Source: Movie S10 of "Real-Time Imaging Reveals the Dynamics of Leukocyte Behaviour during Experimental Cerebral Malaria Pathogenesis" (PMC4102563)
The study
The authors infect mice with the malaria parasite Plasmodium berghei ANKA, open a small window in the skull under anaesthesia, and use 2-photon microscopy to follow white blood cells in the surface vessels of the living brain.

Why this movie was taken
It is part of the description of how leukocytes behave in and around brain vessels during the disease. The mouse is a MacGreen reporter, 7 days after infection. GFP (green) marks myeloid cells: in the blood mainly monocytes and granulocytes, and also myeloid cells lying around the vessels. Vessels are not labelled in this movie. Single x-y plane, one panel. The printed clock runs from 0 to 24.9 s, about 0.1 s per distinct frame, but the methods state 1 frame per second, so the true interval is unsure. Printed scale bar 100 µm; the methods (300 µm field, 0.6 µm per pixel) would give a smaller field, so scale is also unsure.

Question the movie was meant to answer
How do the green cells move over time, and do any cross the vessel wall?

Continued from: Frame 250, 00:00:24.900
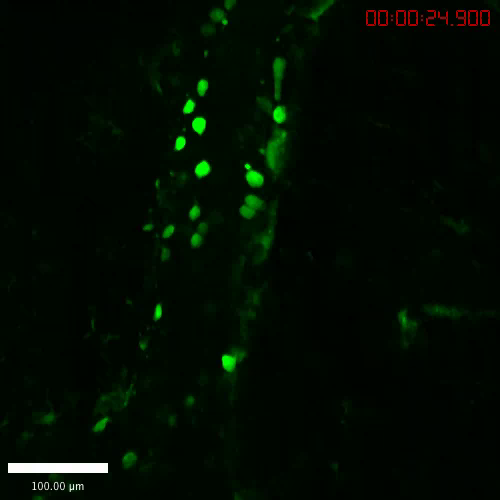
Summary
In this malaria-infected brain, GFP-bearing myeloid cells sort into arrested and travelling populations along what is probably a venule. From 0 to 24.9 s, the compact cells of the column and the held cell opposite keep their places, apart from tissue shifts; a round cell at the low bright body does too, apart from a spell of dimming after 12.0 s. This fits integrin-mediated adhesion to inflamed endothelium, although no adhesion molecule is imaged.

Other leukocytes pass between them in one direction. They take mostly under one diameter per frame at 13.8-14.4 s, one to two near the lining at 2.0-2.9 s and three to four at 3.0-3.3 s, so grip or local flow probably differs between cells. Traffic comes in bursts, thinning by 9.8 s and returning at 10.5-11.2 s, 13.4-14.8 s and the end. Most contacts with arrested cells dissolve, but two rollers brake against the column's top pair, slip past and stop just ahead of it, one by 17.9 s and one by 20.7 s; both remain at 24.9 s. Elongated, branched cells persist along the wall, probably as perivascular macrophages. Pulse, breathing and depth changes move the banks back and forth, notably at 2.9-3.4 s. A sudden, lasting jump of the whole field at 11.9-12.0 s is more likely animal or tissue movement.

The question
The movie partly answers it. Myeloid cells stay arrested, move along the vessel, or change from one to the other. The arrested cells recur from 0 to 24.9 s; the clearest travellers are at 0.5-0.8, 2.0-2.9, 3.0-3.9 and 13.4-15.5 s. Rolling cells come to a stop at 16.8-17.9 and 19.9-20.7 s. They then stay for about 70 and 42 frames, which meets a 30 s criterion for adherence used in pial vessels (PMC3118350) at one frame per second but not by the printed clock. At one frame per second and the methods' scale, the slow roller would move at about 5-8 µm per second; by the printed clock and bar, about ten to twenty times faster. Cells in the paper's uninfected vessel mostly appear as flattened single-frame marks, whereas travellers here stay compact and can be followed, so most are probably slowed by the wall.

No cell visibly crosses the wall. Several rollers vanish beside the lining's swelling, for example at 17.6, 18.7 and 22.1 s, but while still moving, so leaving the focal plane is likelier. Crossing is not excluded: the vessel is unlabelled, only one plane is recorded, and extravasation in other tissues usually takes minutes. Cells beside the lining cannot be placed inside or outside the endothelium.

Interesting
1. Two leukocytes settle close together on the column's bank after touching cells already bound there, while at least two others take the same route without stopping, and the held cell retains no visitor for long. Secondary capture, patchy endothelial adhesiveness or sheltered flow could each do this. Confidence is fairly high that they arrested and low on the cause. Labelling ICAM-1, VCAM-1 and plasma flow, then blocking each ligand, would test it.

2. Sub-cell-sized GFP bodies creep along the column's bank, clearly at 3.5-4.7, 12.0-12.6 and 14.8-16.4 s, slower than most leukocytes; two stall behind the top pair from about 4.7 s. They could be myeloid microvesicles, shed membrane or the edges of partly focused cells. I am fairly sure they move, but not what they are. Fast z-stacks with membrane, nuclear and platelet labels would separate these.

3. Leukocytes brake against the top pair and slip round it (16.8-17.4, 18.0-19.0 and 20.2-20.7 s). Weak L-selectin and PSGL-1 adhesion between leukocytes could be involved, as in secondary tethering in other vessels (PMC5437312). Confidence is low, since endothelial adhesion or slow flow could do the same. Blocking PSGL-1 or L-selectin while tracking speeds at a verified frame rate would test it.

